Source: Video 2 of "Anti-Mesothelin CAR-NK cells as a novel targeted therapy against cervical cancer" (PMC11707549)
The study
The authors equip the human natural killer line NK-92, and primary NK cells, with a chimeric antigen receptor (CAR) against Mesothelin, a surface protein, and test them against cervical cancer cell lines in flat (2D) and spheroid (3D) cultures.

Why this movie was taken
It appears to belong to the 2D live-cell imaging assay, in which mCherry-expressing SiHa target cells (red) are imaged with effector NK-92 cells (green; the modified NK-92 cells carry eGFP) at a 1:1 ratio. Single panel, phase contrast with red and green overlaid, apparently from an Incucyte. The file does not say which effector is shown: anti-Mesothelin CAR, or the control truncated receptor lacking the antigen-binding and hinge domains. SiHa is inferred from the matching figure. The printed clock runs from 0 to 2 days, about 2 h per frame. Scale bar 400 µm; field 1.75 x 1.29 mm.

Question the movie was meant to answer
How do the number, shape and position of the red target cells and the green effector cells change during co-culture?

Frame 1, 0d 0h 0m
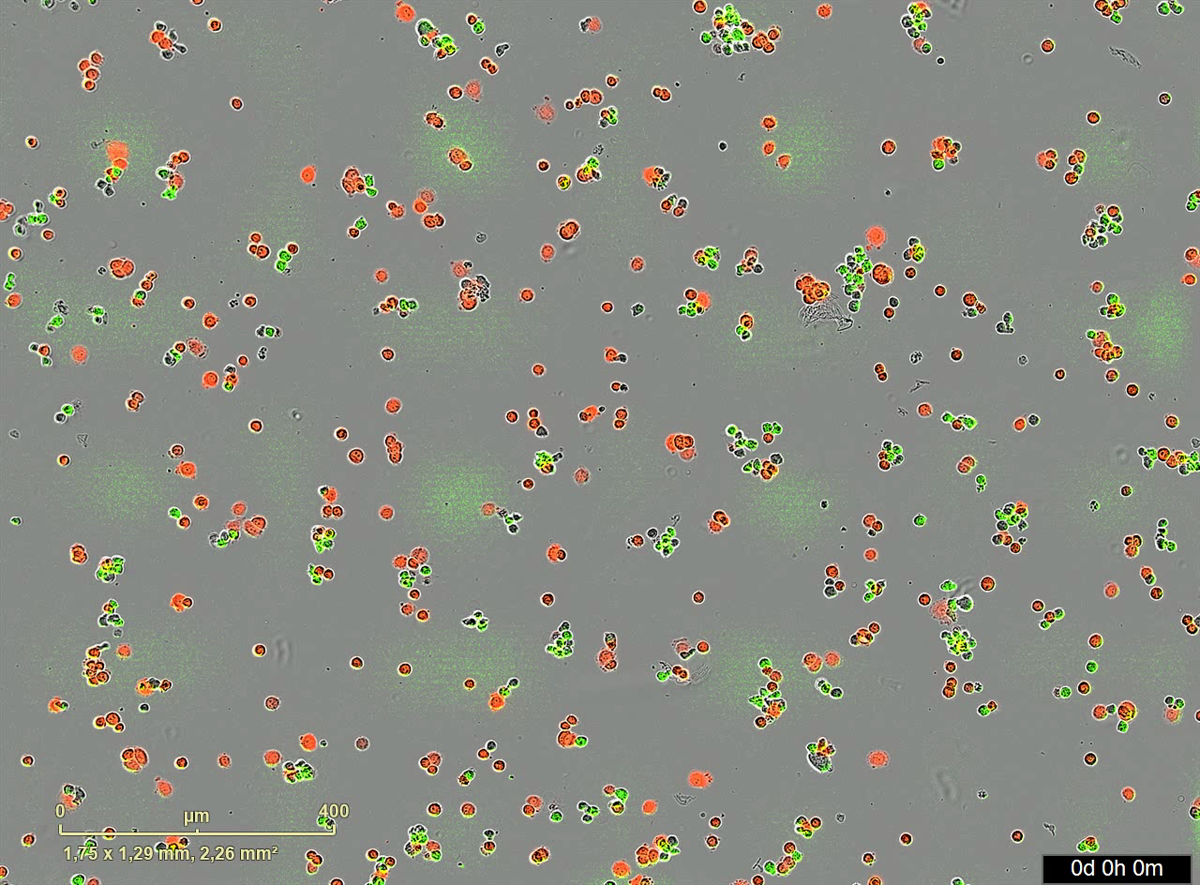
This co-culture pits NK-92 killer cells against SiHa cervical carcinoma cells. SiHa cells are adherent: after seeding as rounded cells, they normally settle, spread and divide. NK-92 cells stay in suspension, tend to grow in clumps, and crawl until they meet a target. When an NK cell recognises a target, it forms an immune synapse and secretes perforin and granzymes, which drive the target into apoptosis. An anti-Mesothelin CAR should trigger this on binding Mesothelin. With the truncated control receptor, only NK-92's natural activating receptors could do so, so some killing is possible with either effector, and the file does not say which is shown.

The contest has barely begun. Nearly all mCherry-positive SiHa cells are still round and phase-bright, singly or in small groups, as expected soon after plating, so roundness here is not evidence of death. A few paler, ragged-edged ones may be starting to attach, or may be damaged. The smaller eGFP-positive NK cells already sit in clumps, several touching SiHa cells, though contact alone does not show a synapse. Some round cells show little of either reporter; those within the NK clumps are probably dim NK cells. Many SiHa cells have no NK neighbour yet, so effectors must migrate to reach them.

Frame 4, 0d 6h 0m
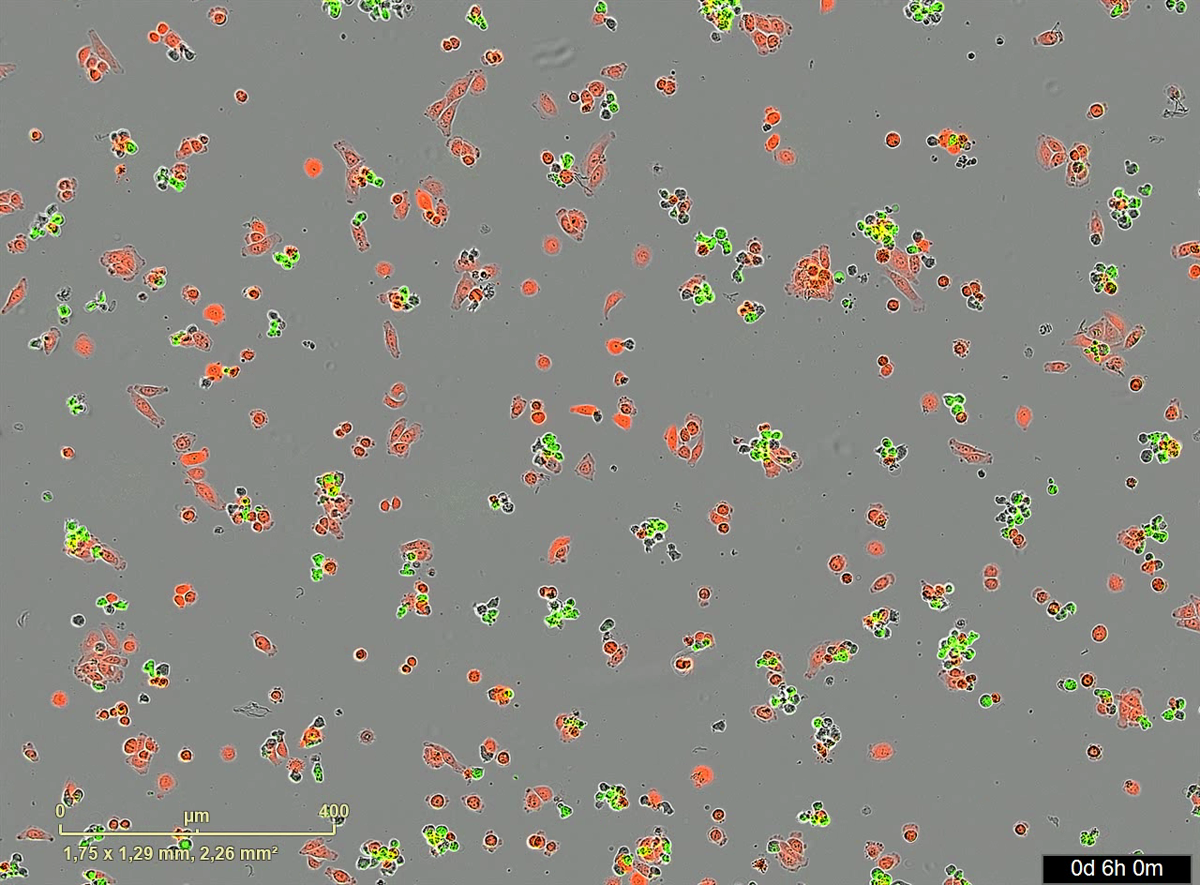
The SiHa cells are settling in while the NK-92 cells gather around them, and there is still no clear wave of killing. By 2 h some targets show ruffled margins, and by 4 to 6 h many have flattened into spindles or polygons. This is probably integrin adhesion coupled to actin-driven protrusion. Their mCherry looks paler where the cell is thinner, which need not mean reporter loss.

NK cells are motile: near the middle of the field, neighbouring clumps have merged by 6 h around SiHa cells, some of which are still spreading. Contact has therefore not stopped those targets from attaching. Elsewhere, a probable eGFP-dim NK cell stays on one target throughout and stretches out at 4 h; that target remains round and mCherry-positive.

Many targets have yet to spread, with or without NK neighbours, so roundness remains ambiguous. Of the pale cells noted earlier, some were evidently attaching, while several smooth discs have neither moved nor spread and may be damaged.

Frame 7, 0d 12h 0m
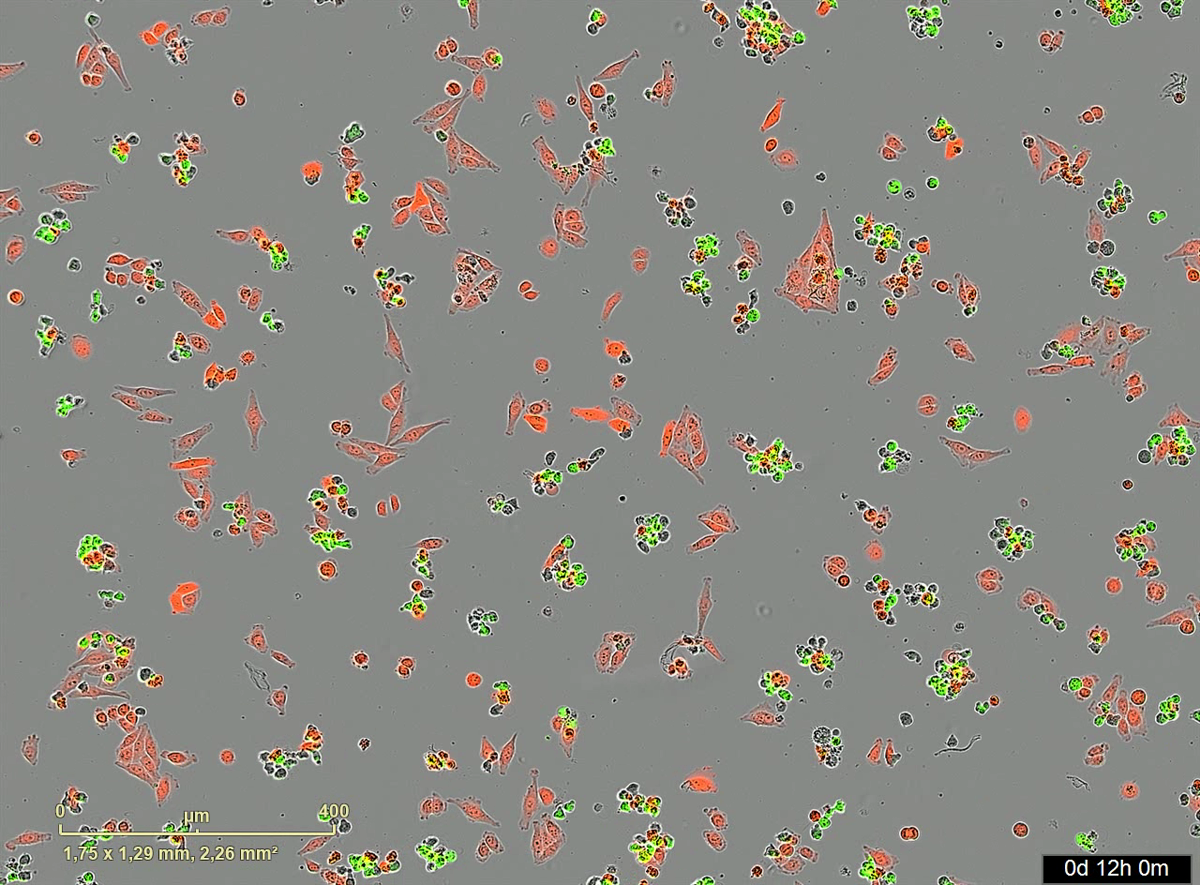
Two outcomes now diverge: SiHa cells away from the NK clumps keep spreading, while some engaged by NK-92 cells lose their spread shape. The clearest case is a lone target near the centre of the field. NK cells touch it at 8 h, a round cell sits on its star-shaped body at 10 h, and by 12 h only a small granular, mCherry-positive remnant lies among NK cells. This fits perforin/granzyme killing, with caspases collapsing the cytoskeleton and adhesions, though no death marker confirms it. Beside the neighbouring clump, a smooth, pale mCherry-positive balloon has appeared by 12 h, so a second target may be swelling and leaking instead. At the left edge, targets still spread beneath a clump at 10 h are drawn into a compact ball by 12 h; NK cells may be partly hiding them.

Contact remains far from uniformly lethal: the target with the persistent NK partner still keeps its mCherry. The large triangular colony also expands, but the eGFP-positive cell at its edge is smooth, round and motionless, so it may be a damaged effector and says little about resistance. Recognition or lytic triggering probably varies between pairs, and natural NK-92 receptors could explain these losses as well as the CAR.

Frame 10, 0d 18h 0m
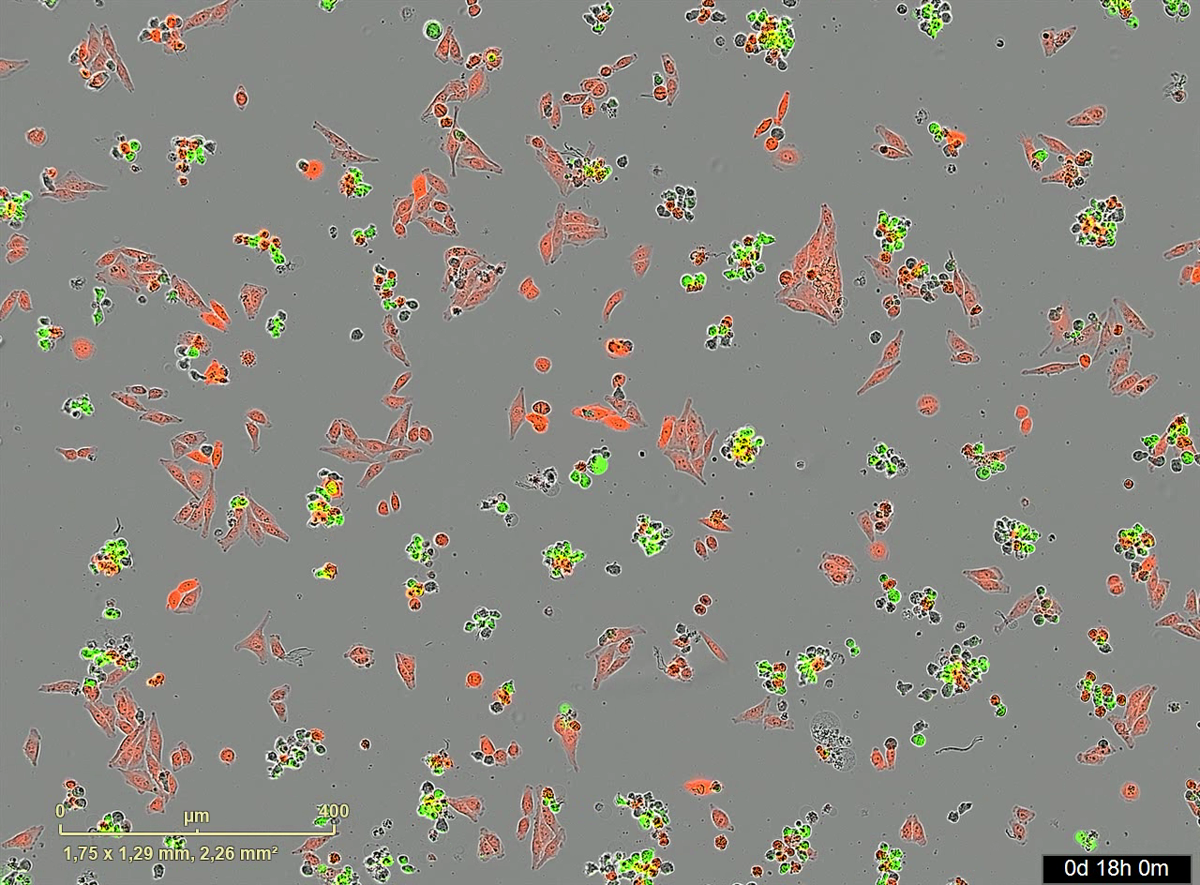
Division by surviving SiHa cells is now competing with NK-92 attack, so rounding marks two opposite fates. A lone spindle left of centre, with no NK neighbour, balls up at 16 h with thin retraction fibres and is two smaller mCherry-positive cells by 18 h, as expected of mitosis. The triangular colony holds a round cell with a plate-like dark bar at 14 h, probably aligned chromosomes, so proliferation likely contributes to its growth.

Targets beneath NK clumps fare worse. One of two spread cells under a clump above centre is lost between 14 and 16 h while its neighbour stays flat. Another, beside a clump right of centre, is drawn in and rounded, leaving mCherry overlapping eGFP. Both fit contact killing, though clumps can hide targets. The pale balloon near the former lone target loses its mCherry between 12 and 14 h and leaves an empty ghost, which suggests membrane rupture. One SiHa cell rounds and turns granular by 18 h without an obvious NK partner, so not every death need be NK-driven.

Effectors die too. The smooth eGFP-positive disc at the triangular colony's edge loses its eGFP between 14 and 16 h, leaving a pale ghost, and another swollen disc near the centre is probably a dying NK cell.

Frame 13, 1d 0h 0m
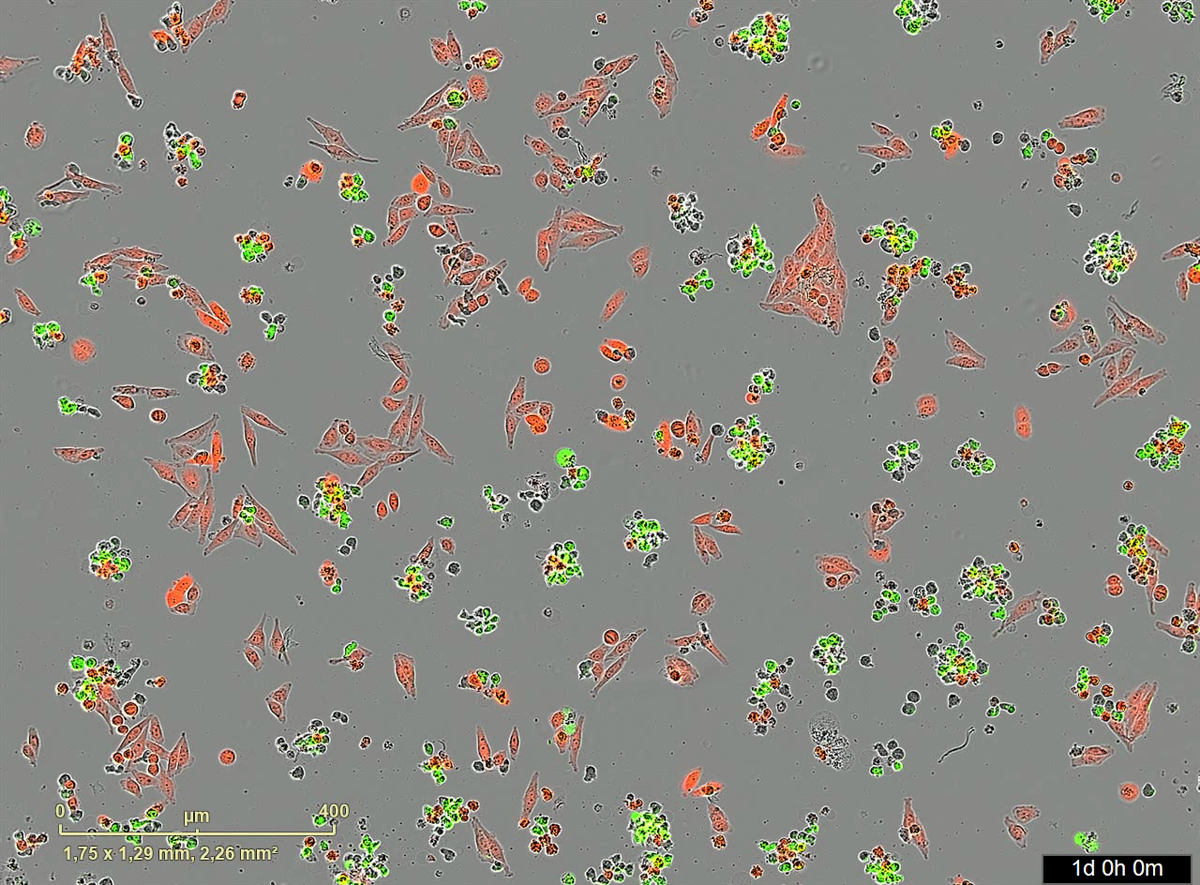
NK-92 cells are now breaking into established SiHa colonies, even as other targets keep dividing. The compact colony beside the large clump just right of centre is intact at 18 h, is touched at its edge by NK cells at 20 h, and has lost a lower cell by 22 h with effectors among its members. By 24 h only a few separated cells remain, one rounded with a dark bar suggesting metaphase. Loss within about 4 h of contact fits contact killing by NK cells arriving from the clump. Single NK cells can kill several targets in turn in other work (PMC1828617), but no effector can be followed here from one victim to the next. Just right of the triangular colony, spread targets likewise shrink into granular, mCherry-positive remnants.

Division does not guarantee escape. In the lower right, a SiHa pair rounds up and becomes four cells by 22 h, but an NK clump occupies their site at 24 h, so they are killed or merely hidden. The triangular colony still persists and holds two newly rounded cells, perhaps fresh daughters, so control remains patchy.

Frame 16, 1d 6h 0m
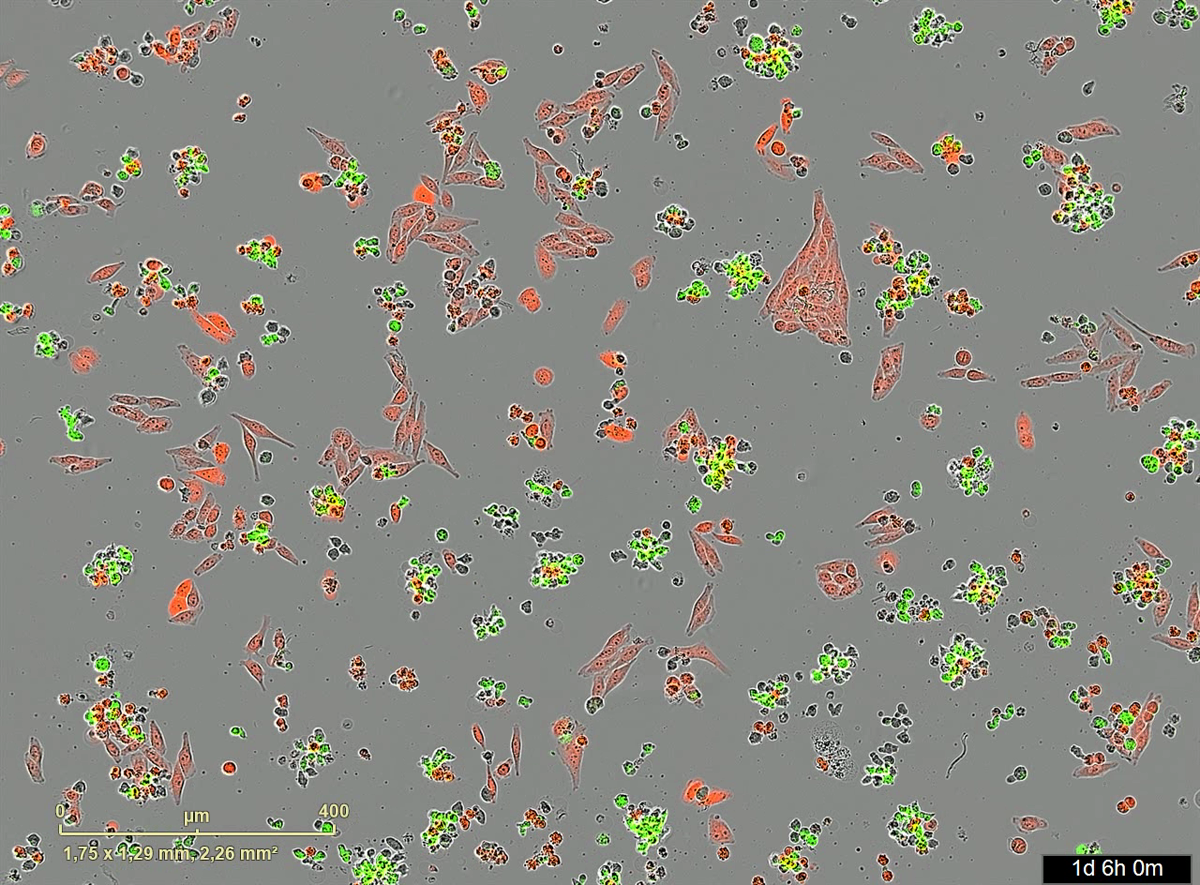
Division is rebuilding small SiHa colonies while NK-92 clumps travel to new targets. Above centre, a group of spread cells becomes several rounded cells in pairs by 26 h and a flat colony by 28 h. Below and right of the triangular colony, a small patch without obvious NK contact passes through a plate-bearing, metaphase-like stage and forms a tight island. The metaphase-like cell in the broken colony probably also divided, since several rounded cells appear there at 26 h, but the neighbouring clump then moves onto them and some remain spread beneath it.

Left of centre both fates lie side by side: targets around an eGFP-positive clump round up and shrink, while two neighbours show plate-like bars at 28 h and give way to several smaller spread cells by 30 h, as expected of mitosis. Effectors also infiltrate the lower-right colony. Near the centre, the strongly mCherry-positive target held by eGFP-dim NK partners since the start has become two cells lying side by side. Between 28 and 30 h one of them is lost and a pale empty ring lies beside the other, so prolonged contact probably killed one while sparing its neighbour.

NK-92 cells are lost too: the swollen disc loses its eGFP between 26 and 28 h and appears to leave a pale ghost, supporting death with membrane rupture.

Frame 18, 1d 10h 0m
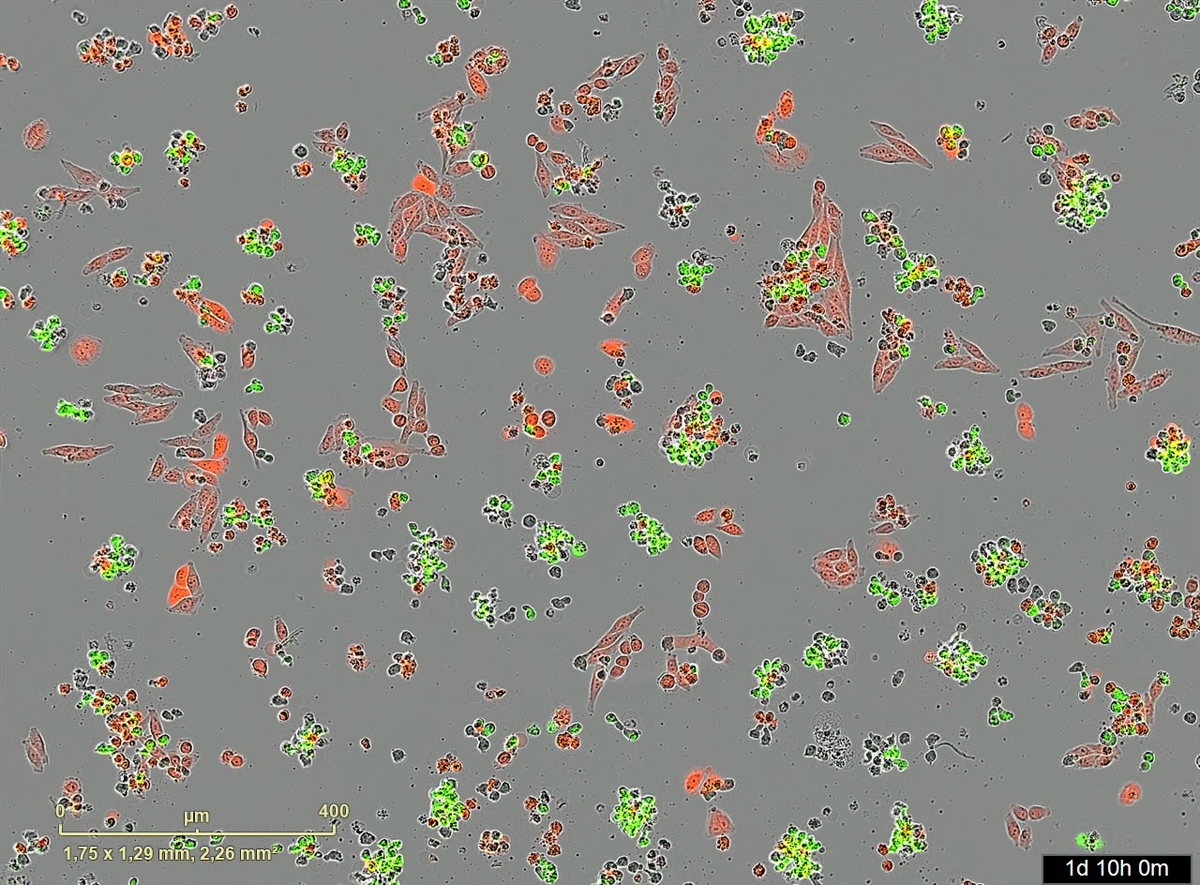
NK-92 cells have now breached the largest SiHa stronghold. The clump just left of the triangular colony crawls onto its flank by 1d 8h, while the cells there still look spread. By 1d 10h that side is a mass of rounded, granular mCherry-positive bodies mixed with effectors, while the opposite side stays flat. Damage confined to the contacted side favours local synapse-directed killing over a diffusible toxin or general culture decline, although the clump hides some targets. Similar rounding begins where NK cells reach one end of the four-cell patch just below: the upper two round up while the lower two stay flat. A spindle low in the field also shrinks after effectors settle on it, leaving granules and a smooth mCherry-positive balloon. The clump near the centre has largely overrun the remaining spread cells of the broken colony.

SiHa division continues in the gaps. The barred cell right of the colony becomes two flat, spread cells by 1d 8h, supporting the metaphase reading, but by 1d 10h an effector touches this group and one cell is already a granular remnant. Below centre, a lone spindle becomes a row of rounded cells, one barred, probably dividing.

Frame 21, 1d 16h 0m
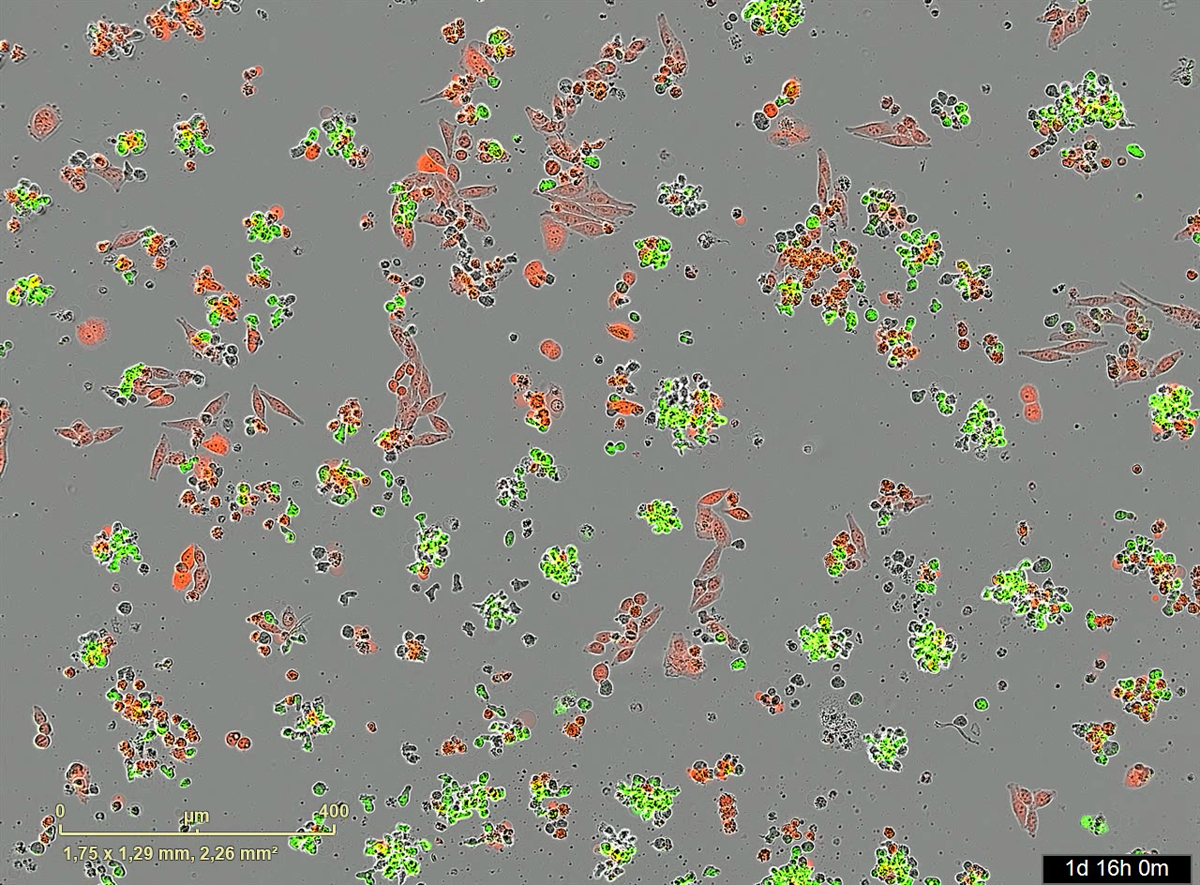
NK-92 cells finish off the triangular SiHa colony, and the killing spreads across it cell by cell. At 1d 12h effectors lie among its members while the far side is still flat; by 1d 14h most are rounded, and by 1d 16h little beyond the spindle at the tip stays spread. This advance with the contact front strengthens the local-killing reading. The tight island below and right repeats it faster: intact at 1d 12h, touched by an NK clump at 1d 14h, reduced to one spindle beside granular bodies at 1d 16h. The two daughters right of the colony also shrink to remnants after contact. Many such bodies keep mCherry, probably because apoptotic membranes hold it for hours, so mCherry signal lags behind death.

Uncontacted SiHa cells still recover from rounding. The barred row below centre re-spreads by 1d 12h, supporting mitosis, and lengthens into a strand; the flat group left of the triangular colony also persists, despite NK cells nearby.

